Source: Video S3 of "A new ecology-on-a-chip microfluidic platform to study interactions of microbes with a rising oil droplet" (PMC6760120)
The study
The authors built a microfluidic channel in which a single crude-oil droplet (Macondo surrogate) is pinned between the top (PDMS) and bottom (glass) walls, while a bacterial culture is pumped past it to mimic a droplet rising through seawater. They film how different bacterial isolates interact with the oil-water interface.

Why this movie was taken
It is one of three test experiments, each with a different isolate; this one uses Pseudomonas sp. (ATCC 27259). The culture was grown in a separate loop to OD600 0.4, then flowed past the droplet at about 2 mm/s. Single panel, unstained, 20X differential interference contrast, focused at the channel mid-plane according to the flow-measurement methods. The dark disc is the oil droplet. Flow direction is not labelled in the frames. Images were taken every 30 s; the printed clock gives time since first exposure to the bacteria and runs from 0 to about 31 h. Scale bar 100 µm.

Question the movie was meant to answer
What, if anything, changes at and around the droplet during exposure to the flowing bacteria, where, and when?

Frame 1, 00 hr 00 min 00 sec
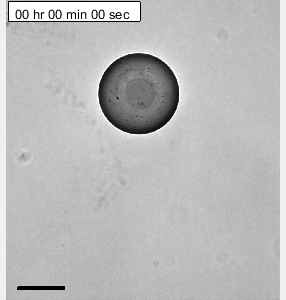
A crude-oil droplet, pinned between the channel's glass floor and PDMS roof, stands in for one rising through seawater, and a suspension of Pseudomonas sp. is just beginning to stream past it. At about 2 mm/s, a cell passes this droplet, roughly 170 µm across, in about a tenth of a second, so colonisation depends on cells striking the oil-water interface and holding on against shear. In other work, Pseudomonas strains adhere to oil through hydrophobic surface components, then secrete polysaccharide, protein and DNA. That matrix can stiffen the interface into a film or be drawn by flow into threads (streamers) behind the droplet, and some strains release surfactants that lower interfacial tension. The experiment asks which of these, if any, this isolate does.

For now the interface appears bare and governed by interfacial tension, which keeps the oil's outline smooth and circular, with no visible film, attached aggregates or trailing threads. The paler central disc is probably where the oil flattens against a wall, and the faint patches in the channel are probably pre-existing deposits on the walls. The small specks within the oil's outline could sit on a wall, at the interface or inside the oil. Single bacteria are too small to resolve clearly here, so a few early attached cells cannot be excluded.

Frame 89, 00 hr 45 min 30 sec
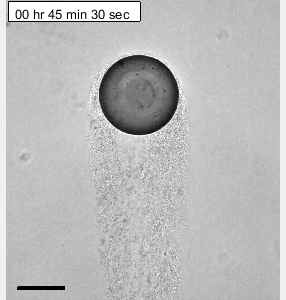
The droplet has gained a long wake of particulate material, which shows that the flow runs from its bare side toward the trail. The first material is short-lived: a sparse patch sits behind the oil at about 14 min, a thin row lies farther downstream at 17 min, and one or two faint rows trail the oil by 21 to 28 min, yet their grains cannot be matched from one view to the next. Single threads probably form and break away repeatedly. In other experiments with this strain on pinned oil droplets, filaments anchored to the rear of the oil appeared and detached in the first half hour before bundling into a tail [PMC7062730]. By 35 min the trail widens and thickens quickly, and by 45 min it flanks the droplet from around its equator. The band narrows slightly downstream, as streamlines closing behind an obstacle would, so its contents probably come from fluid that grazed the interface.

The grains are probably cells and small aggregates held in sticky matrix anchored to the oil. One division at most fits into 45 min, so capture from the flow must dominate over growth. Shed oil microdroplets or wall-attached cells remain possible. The outline is still round, so interfacial tension still sets its shape, but the oil now sits about 3 µm farther downstream relative to a fixed wall spot, as extra drag from the trail might cause. The specks over the droplet rearrange, so they probably move at the interface or within the oil.

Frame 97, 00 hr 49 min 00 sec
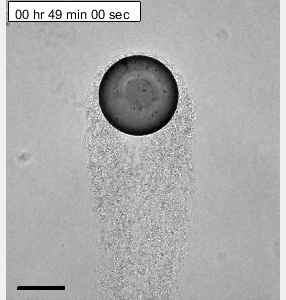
The particulate layer is spreading upstream around the droplet and building outward, so capture or release of material is still under way. In three and a half minutes, grains that began near the equator have reached the shoulders of the upstream half, thinning toward the leading tip. Beside the equator, the layer has thickened from roughly 15-20 to 25-30 µm. The wake has widened with it and its middle has filled in, apart from a clearer pocket behind the rear pole, where slow, sheltered fluid probably receives few particles.

This interval is too short for growth to matter. A layer many cells thick could be loose cell-matrix aggregates tethered to the oil, but the spread against the flow also fits cells settling on the nearby walls, perhaps favoured by dissolved hydrocarbons or slower flow there. Shed oil microdroplets remain possible. The oil's outline stays round and its size is essentially unchanged, so nothing yet indicates a film stiff enough to deform it or measurable oil loss.

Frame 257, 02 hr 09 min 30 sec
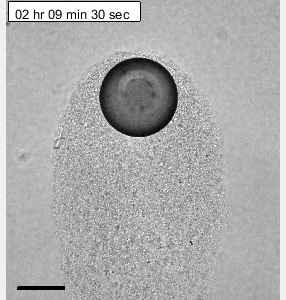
The particulate zone keeps expanding, now mostly sideways and more slowly. Its greatest width grows from about 220 to 360 µm, fastest in the first 25 min and little in the last 15, while a thin rim closes around the leading tip. The zone has become a smooth bullet with a fairly sharp edge, still narrowing downstream, and grains have nearly filled the sheltered pocket behind the droplet.

Since it now reaches roughly 100 µm beyond the oil at its sides, a coat on fluid that merely grazed the interface, as I suggested, no longer explains it. A mesh of matrix threads tethered to the oil, which crosses streamlines and traps passing cells, would explain growth outward and against the flow. In other experiments with this strain and type of channel, focusing on both walls showed that the threads formed at mid-channel and did not start from the walls [PMC7062730]. A carpet on the glass or PDMS cannot be excluded from this single plane; division could now add to capture, and oil microdroplets remain possible.

The oil stays round, but sits about 4 µm farther downstream and is perhaps 1% narrower, near the measurement limit. Added drag from the growing layer would fit the shift. Fewer specks remain over its outer region.

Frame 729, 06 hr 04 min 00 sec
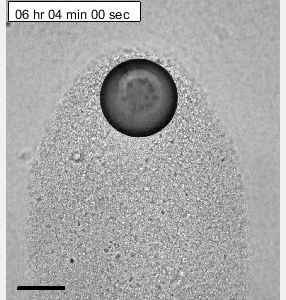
The grainy layer is still recruiting material at its margin, though more slowly: its greatest width grows from about 360 to 460 µm, mostly before 03 hr 30 min, and its flanks no longer narrow downstream. Two large grains near the early edge end up tens of micrometres inside it, so expansion probably comes from new material settling beyond them, not outward stretching. Division could now contribute, but this slowing is not what unrestricted growth would give.

Several large grains creep downstream, one ring-like grain by only about 10-15 µm per hour and also inward. Material fixed to a wall would not do this. Cells in a slowly yielding matrix, tethered to the oil or slipping along a wall, fit better; oil microdroplets remain possible.

The oil stays round, with no sign of a stiff film, but is about 1% narrower again. Its upstream edge retreats by about 3 µm while its rear moves only 1-2 µm downstream, so slight slippage and slow shrinkage probably both contribute. Dissolution, shedding or bacterial uptake could cause the shrinkage.

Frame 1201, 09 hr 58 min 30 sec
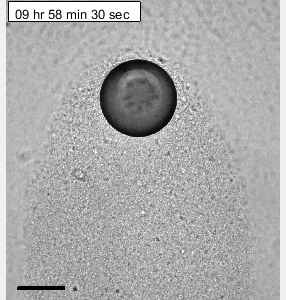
The layer has stopped gaining ground beside the droplet and is now being carried downstream faster than it is replaced. Just behind the oil its flanks draw in gradually by roughly 10-25 µm, partly before 08 hr 15 min; beside the equator they begin to retreat after about 08 hr 40 min. They become sparse and ragged, while the layer stays about 460-480 µm wide farther downstream.

A large ring-like grain behind the droplet creeps about 40 µm while a dark grain farther back travels about 60 µm. A spot just outside the layer stays fixed, so stage drift is excluded and the layer cannot be fixed to a wall. The ring-like grain's speed roughly doubles, from about 7 to 15 µm per hour. Faster movement farther back suggests cells in a soft matrix stretched by shear, though division within the layer could also push material downstream. The late acceleration probably reflects weakening anchorage or matrix; fewer incoming cells could add to the thinning.

The oil stays round, and its upstream edge recedes by only 1-2 µm, so any shrinkage is very slow.

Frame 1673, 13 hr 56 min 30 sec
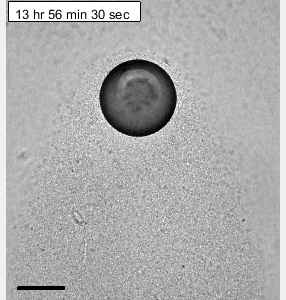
The layer is now flowing downstream faster, as a soft sheet sliding past the pinned oil. The ring-like grain moves about 90 µm in four hours, speeding up from roughly 10-15 to 30-40 µm per hour, while the spot outside the layer stays fixed. The grain is drawn from a ring into a narrow, tilted body, and from about 12 hr a thin thread, some 70 µm long at the end, lies just downstream of it. This supports a cohesive, viscous matrix deforming under shear; the thread is probably stretched matrix or a chain of cells.

Coarse grains largely vanish beside the droplet, leaving a finer, fainter texture, and the layer becomes a wedge, narrow at the oil but broader downstream. Aggregates are probably being swept away while small new units, cells or oil microdroplets, refill the space. So supply continues but lags near the oil.

The oil's outline and diameter are essentially unchanged, so the slow shrinkage I proposed gains no support here.

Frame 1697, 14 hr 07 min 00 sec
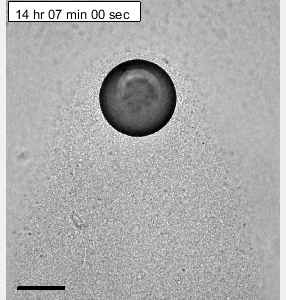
The cohesive layer keeps sliding past the pinned oil, but the creep is unsteady. The ring-like grain, a dark grain on the opposite flank and another far downstream do not advance for the first seven minutes and slip back by about 1-3 µm. The ring-like and far-downstream grains then move downstream together, by roughly 10 µm, in the last three and a half minutes. The oil and the outlying fixed spot stay put, so the stage did not move. Similar small steps forward and back had been running through the layer for some hours, so this is part of its normal jitter rather than a single event.

Because widely separated grains pause and move together, the cause probably acts on the whole sheet: either fluctuating flow, or a matrix whose anchorage sticks and then slips. The slight recoil suggests elasticity as well as viscous flow, as in other bacterial biofilms, unless the flow itself eased. Growth pushing the layer outward is unlikely to give such abrupt steps. Averaged over the interval, the ring-like grain's speed still matches the earlier 30-40 µm per hour.

The thread persists, and neither the wedge of material nor the oil's round outline clearly changes.

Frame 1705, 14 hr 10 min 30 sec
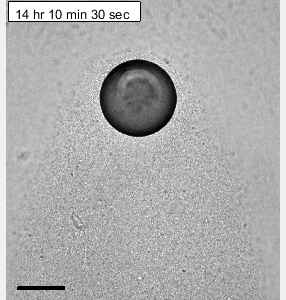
The cohesive layer has returned to slow creep after its abrupt slip. The ring-like grain and dark grains on both flanks and far downstream advance only about 1-2 µm in three and a half minutes. That is roughly 15-35 µm per hour, close to the long-term rate though with large uncertainty over so short an interval. None moves back upstream, so most of the slip has not been recovered elastically; probably the matrix yielded, or its anchorage gave way and re-formed. A brief change in flow remains possible.

The ring-like grain keeps its tilted, narrow form and the thread remains faintly visible, so the sheet still holds together. A dark speck and a small ring beside the oil are no longer evident; they may have detached, but a single frame cannot show that.

The oil stays round and unchanged in size. Its roughly 1 µm sideways offset is shared by the fixed outlying spot, so it is probably image registration.

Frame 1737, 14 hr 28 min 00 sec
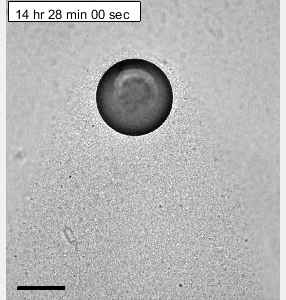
The cohesive layer is shearing downstream faster and in jerks, and it recoils partway through. The ring-like grain and a dark grain far downstream move together, the ring-like grain by about 30 µm in 17.5 minutes, roughly 110 µm per hour, or about three times the earlier average. It covers some 20 µm in the first seven minutes, slips back about 5 µm by 14 hr 21 min, then advances again.

The speed-up begins at 14 hr 14 min, in the same frame as an 8 µm sideways shift of the whole field shared by the oil and fixed wall spots. At that step, measured against the fixed spot, grains on opposite sides of the midline jump apart, by about 10 µm on one side and 5 µm on the other, and stay there, so the sheet fanned out abruptly rather than drifting outward. A disturbance of the chip or its flow probably triggered both changes. The joint recoil weakens my claim that slip is not elastic: the sheet probably stores some strain and springs back when its load eases. Pulsing flow could supply that load change.

A new dark grain behind the oil travels with the sheet, probably a captured aggregate. The thread persists but fades by the end. The oil stays round and unchanged in size.

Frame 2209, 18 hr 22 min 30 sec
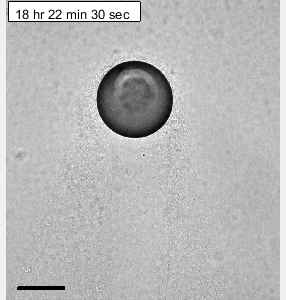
The layer is now being lost: material slides downstream faster than it is replaced, and it thins from a dense wedge to two faint bands trailing from the droplet's flanks. The ring-like grain covers about 80 µm in 77 minutes, accelerating from roughly 55 to 70 µm per hour, and has left the field by 16 hr 27 min. The wedge is still densely filled at 15 hr 45 min, thins and narrows by 17 hr 05 min, then opens along its midline by 17 hr 44 min.

Clearing directly behind the oil restores the early pattern of side bands and a sheltered pocket, so replacement probably occurs mainly at the flanks and has slowed. Fewer cells in the flow, weaker matrix or stronger shear could explain this; dispersal is another possibility.

The oil stays round and nearly constant in size, but both its ends shift about 4 µm downstream while the outlying spot does not. The inner pale arc barely follows, so the droplet may be leaning from a pinned wall contact. No deforming film is evident.

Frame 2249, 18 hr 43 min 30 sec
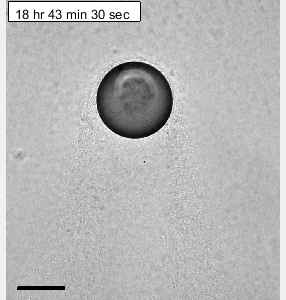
The thinned layer has become a fast, two-stream conveyor that is still losing material: cells or aggregates seem to enter at the oil's flanks and leave downstream within an hour or two, while both side bands grow gradually fainter and narrower. Their fine texture weakens by roughly 10-20% and their outer reach shrinks, so supply still falls short of loss, though the decline is slow. A grain at the far outer edge moves roughly 15 µm downstream and also outward in three and a half minutes. A dark grain in the opposite band covers about 50 µm in seven, several times the earlier creep. The weaker, sparser matrix probably resists shear less, although faster flow would do the same.

A speck in the sheltered pocket gains only about 14 µm in 21 minutes, jerking forward and twice slipping back, by about 4 and then 8 µm. Elastic tethering or fluctuating flow could explain those recoils.

The oil shifts another 1-1.5 µm downstream relative to fixed wall spots, near the measurement limit, and stays round. The mottled patch within its outline keeps rearranging, probably material at the wall-facing interface.

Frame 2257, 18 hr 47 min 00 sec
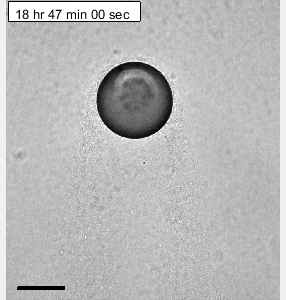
The two-stream conveyor keeps running with no clear net gain or loss: both side bands persist, but few individual grains can be matched across three and a half minutes. Cells or aggregates in the bands are therefore probably still being carried away and replaced, although image noise at this grain size could hide some that stayed put.

The speck in the sheltered pocket advances only about 2 µm while the outlying fixed spot barely moves. That is roughly 35-40 µm per hour, close to its average over the previous 21 minutes, and it shows no recoil this time. Its slowness beside the quicker bands noted earlier fits weaker shear behind the oil, or tethering by residual matrix.

The oil stays round and the same size, with any further downstream shift under 1 µm, so its drift is not confirmed here. The mottled patch within its outline changes only in detail, suggesting slow rearrangement of loosely held material, probably at the wall-facing interface.

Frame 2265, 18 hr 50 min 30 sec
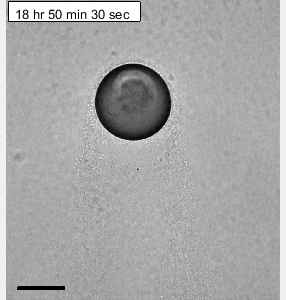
The cells or aggregates trailing from the oil still form two side bands, but the speck in the sheltered pocket has abruptly broken from its slow creep. It moves about 11 µm downstream and a similar distance sideways in three and a half minutes, after subtracting a field shift of roughly 4 µm shared by fixed wall spots. Downstream, that is nearly 200 µm per hour, about five times its recent average. The jump coincides with the field shift and an abrupt darkening of the view, so a disturbance of the chip or flow may have moved it; a partial release from residual matrix is also possible. The sideways component suggests a changed pull or local flow rather than simply faster downstream shear.

Grains stand out more sharply close to the oil on one flank, but the fine texture farther out on that flank and downstream of it drops by roughly a third to a half. Material was therefore probably lost there, although the darkening makes the amount uncertain. Two dark grains on the inner edge of the opposite band are probably transported aggregates.

The oil stays round and unchanged in size, and shifts only about 1 µm relative to the wall spots. The mottled patch within its outline rearranges further.

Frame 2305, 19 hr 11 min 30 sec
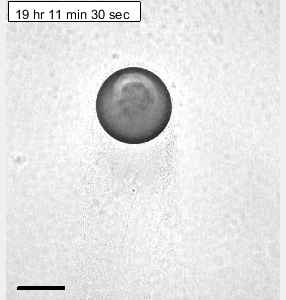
The two-stream conveyor keeps carrying cells or aggregates past a slower sheltered zone. A bright grain on the outer side of one band can be followed for about 85 µm in 17.5 minutes, roughly 290 µm per hour. The speck behind the oil gains only about 20 µm in that time, despite pauses. This contrast supports weaker shear, stronger tethering, or both in the pocket. The outer reach of the bands also draws in by roughly 10 µm on each side, so the layer is still narrowing.

In the last three and a half minutes the speck jumps a further 15-20 µm downstream and about 10 µm sideways, after subtracting a roughly 7 µm field shift shared by the oil and outlying wall spots. Its previous sideways jump also accompanied a field shift, so a disturbance of the chip or flow now seems likelier than spontaneous matrix release.

The bands look sparser beside the oil at the end, but an abrupt brightening lowers contrast, so this does not establish loss. The oil remains round and unchanged in size, without a deforming film.

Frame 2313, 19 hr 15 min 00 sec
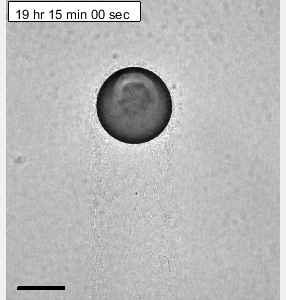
The two side bands of cells or aggregates still flank and trail the oil. With the abrupt brightening gone, fine grains are again visible from about its equator downstream, so most of the sparseness in my last note was lost contrast, not detachment. One band, however, is truly thinner than before the brightening: its texture behind the oil has dropped by about 40% and its outer edge lies some 30 µm closer to the midline. Its outer material was probably swept off, perhaps by the same disturbance that moved the field.

The speck in the sheltered pocket advances about 6 µm downstream and swings about 5 µm back sideways, opposite to its last jump, while the oil and outlying wall spots move less than 1 µm. Downstream, that is roughly 100 µm per hour, slower than its last jump but above its earlier creep. The partial return fits a tether or local flow relaxing after the disturbance.

The oil stays round and unchanged in size, with no sign of a deforming film.

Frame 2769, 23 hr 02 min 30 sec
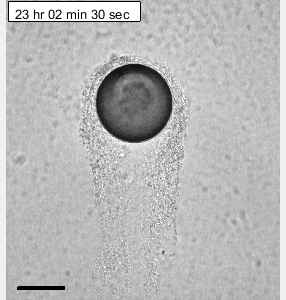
The layer is rebuilding, so the earlier loss was reversible and this system can go through another round of accumulation. Material stays sparse until about 20 hr 30 min, then thickens first beside the oil, while the bands farther downstream follow roughly an hour later. New material therefore gathers at the oil and is carried back from there. Grains spread from the flanks around the leading tip, forming a coat roughly 35 µm thick beside the equator and feeding two denser bands around a still-sheltered pocket. On one upstream shoulder they collect from about 21 hr 30 min around a dark spot already sitting about 20 µm off the oil, so an old remnant may seed the coat there. This repeats the first buildup, but over hours rather than minutes. Fresh capture or local division could contribute, and oil microdroplets remain possible.

Transport continues: a dark grain beside the equator creeps only about 10-15 µm per hour, while one far downstream, if correctly matched, covers roughly 170 µm in 35 minutes.

The oil's leading edge moves about 6 µm upstream relative to fixed wall spots, its rear only about 3 µm, mostly before the regrowth. This undoes much of the earlier downstream lean; reduced drag could explain both changes, but flow was not measured. The oil is also now about 4 µm longer along the flow than across it, roughly 2.5%, so it is slightly stretched or its wall contact has shifted. No wrinkled or stiff film is evident.

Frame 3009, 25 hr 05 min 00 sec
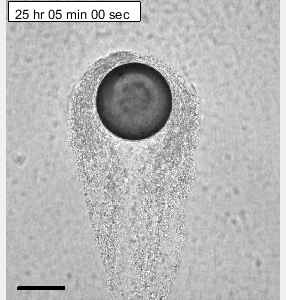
The coat around the oil keeps rebuilding, mostly beside and ahead of the droplet, so supply still exceeds downstream loss. It thickens beside the equator from about 30 to 55 µm, widening the layer from roughly 230 to 275 µm fairly steadily. The first buildup crossed a similar width several times faster, so capture is probably weaker now, and two hours leaves room for division to contribute.

On one upstream shoulder, a small lump becomes a dense cap, with fine streaks following the oil's curve. Its texture hardly moves between views, so the cap is firmly held. Cells or matrix packed there by oncoming flow could explain it; local growth is another possibility. Downstream, the bands fill in and then converge into a taper late in the interval, as at the start, although the sheltered pocket stays sparser.

The oil shifts another 3-5 µm upstream relative to fixed wall spots, continuing its recovery from the lean even as the coat thickens. More coat therefore does not simply mean more drag on the droplet. The oil's slight elongation along the flow shrinks from about 4 to 2.5 µm, so it is becoming rounder, with no sign that the coat deforms it.

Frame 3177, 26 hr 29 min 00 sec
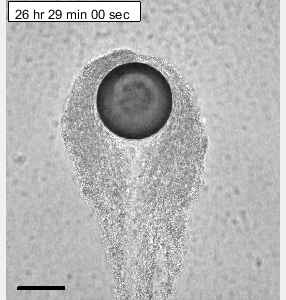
The coat is still gaining material, but now chiefly behind the droplet's equator. Its greatest width grows from about 275 to 305 µm, with more than half the gain in the last 28 minutes, and the widest part shifts from the equator to near the rear of the oil. The tail far downstream stays about as wide, so the layer has become a bulb that narrows abruptly.

Material probably packs into the slower fluid there, while shear strips the outer edge. Ragged shoulders and lumps on the flanks change between views three and a half minutes apart. One dark lump at the edge behind the oil is carried down into the tail by about 25-30 µm per view from about 25 hr 47 min, and reaches the edge of the field by 26 hr 01 min, so shedding of packed pieces is seen directly. The texture near the oil becomes finer and more continuous, consistent with tighter packing of cells and matrix, and the sheltered pocket shrinks to a narrow midline strip. Capture and division remain inseparable.

The oil's rear edge recedes about 2 µm while its front holds: near the measurement limit, possibly the end of the lean's recovery. Its outline stays nearly round.

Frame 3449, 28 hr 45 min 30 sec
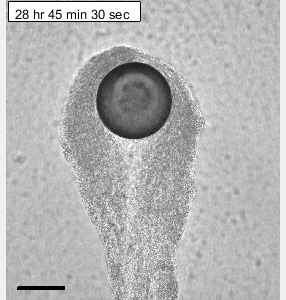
The coat has reached a near-balance between supply and loss: its greatest width fluctuates around 290-310 µm with no net gain, while pieces keep peeling from its edge. At about 28 hr 07 min a large lump juts from the rear of one flank, then slides roughly 180 µm into the tail in seven minutes, reaching the edge of the field. A smaller ledge on the other flank travels about 130 µm in seven minutes soon afterwards. That is 1-2 mm per hour, far faster than the coat near the oil, whose texture barely shifts between views. Loss is therefore probably by repeated failure of the outer margin rather than by the whole mass sliding, and supply must replace those pieces.

Upstream, the dense cap still thickens, from about 28 to 35 µm beyond the oil's leading edge, so capture, local growth or both continue there. The fine, continuous texture extends from the flanks into the rear of the bulb, which now tapers more gradually, so cells and matrix are probably packing more tightly there. The midline strip behind the oil stays sparse.

The oil's position, size and nearly round outline are unchanged within about 1 µm, so the upstream recovery from its lean has stopped.

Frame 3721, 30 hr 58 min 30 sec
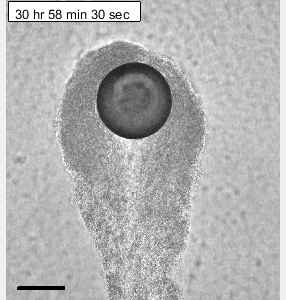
The coat is again gaining material slightly faster than it loses it, mainly ahead of the oil. The dense cap on one upstream shoulder thickens steadily from about 34 to 43 µm beyond the leading edge, while the opposite shoulder stays thin and loosely streaked. Incoming cells alone might be expected to coat both shoulders more evenly, so cohesive matrix or local division probably helps this established patch enlarge.

Beside and behind the oil, the coat's width swings between about 280 and 315 µm, ending perhaps 10 µm wider, so balance there is only approximate. Small ledges keep appearing at the edge near and behind the equator and slide rearward by some 35-45 µm between views three and a half minutes apart, while the coat beneath hardly moves. That fits an outer margin that repeatedly packs, yields and is stripped toward the tail. The bulb becomes more uniformly fine-textured, with a sharper rear boundary against the coarse tail on one flank, where compact matrix probably breaks up under shear. The tail also broadens by roughly 20 µm.

The oil stays fixed and nearly round, so even this thick coat shows no sign of deforming it.

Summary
Material, probably cells in sticky matrix, collects around a pinned oil droplet while flow drags it downstream, so the layer reflects a balance between supply and loss. The oil-water interface begins without a visible film. Short-lived rows of grains appear behind it from about 14 min, then a wake thickens after 35 min and becomes a bullet-shaped layer about 360 µm wide by 02:09 and 460 µm by 06:04. Early buildup is too fast for division, so capture or release of material must dominate. From about 8 h the layer thins beside the oil and creeps downstream as a soft sheet, accelerating and moving in small forward steps and recoils. By 17:44 it has opened along its midline, and the remaining side bands fade and narrow until about 19:30. From about 20:30 it rebuilds, first beside the oil and later downstream, as a denser, fine-textured coat about 300 µm wide that rounds the leading tip and sheds lumps into its tail. Division has time to contribute here. The oil stays nearly round, elongating along the flow by at most about 3% around 21-24 h, so interfacial tension still dominates its shape.

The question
The movie answers where and when clearly, and what only partly. Material accumulates behind and beside the oil first, spreads upstream, is largely lost, then returns as a compact coat. The frames at 00:00, 09:58, 18:22, 19:15 and 30:58 show this sequence. Coherent movement of grains and the sharp-edged final coat favour a bacterial biofilm. The study's other two isolates differ: Alcanivorax shows only sparse rows of specks in its first hours and later wrinkles and elongates its droplet, and Marinobacter forms a close coat and tail over about 10 h, so this wide early layer depends on the strain or culture rather than the oil alone. In related experiments with this strain, focusing on the walls placed the threads at mid-channel, and sterile seawater with beads gave no aggregates [PMC7062730]. In this movie, unstained images still cannot identify matrix, exclude oil microdroplets, or separate growth from capture, and it has no cell-free control. No film that wrinkles the oil is evident; a thin or soft film could be missed.

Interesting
First, the second layer differs from the first: slower to form, denser, finer and lopsided, with a thick cap on one upstream shoulder. The cap begins around a dark spot left there for hours, so an old remnant may have seeded it. Cells may also have shifted from capture toward growth and matrix production. The difference is clear; the cause is a guess. Loss followed by denser regrowth is reported for this strain in the related work, where edge erosion and central hollowing were read as dispersal [PMC7062730]. Labelled cells, matrix stains and a switch to cell-free medium at 21 h would test it.

Second, the first layer creeps, slips and recoils, suggesting a viscoelastic matrix with imperfect anchorage. Its faster shear from 14:14, and jumps of a trailing speck at 18:50 and 19:11, coincide with sudden shifts of the whole field, so handling or flow disturbances probably contributed. I am moderately confident about deformation, less about elasticity, because flow was not recorded. Tracer beads, imposed flow steps and matrix-degrading enzymes would separate these.

Third, the oil's diameter falls by about 5%, from roughly 168 to 159 µm, mostly before 10 h, too gradually to judge between single notes. Dissolution, uptake or shedding could explain it, as could changing wall contact or edge contrast. The oil also moves about 8 µm downstream in the first three and a half hours as the layer builds, which added drag could explain. Shrinkage is likely, bacterial involvement uncertain. Cell-free and killed-cell controls, with three-dimensional imaging and hydrocarbon chemistry, would test it.

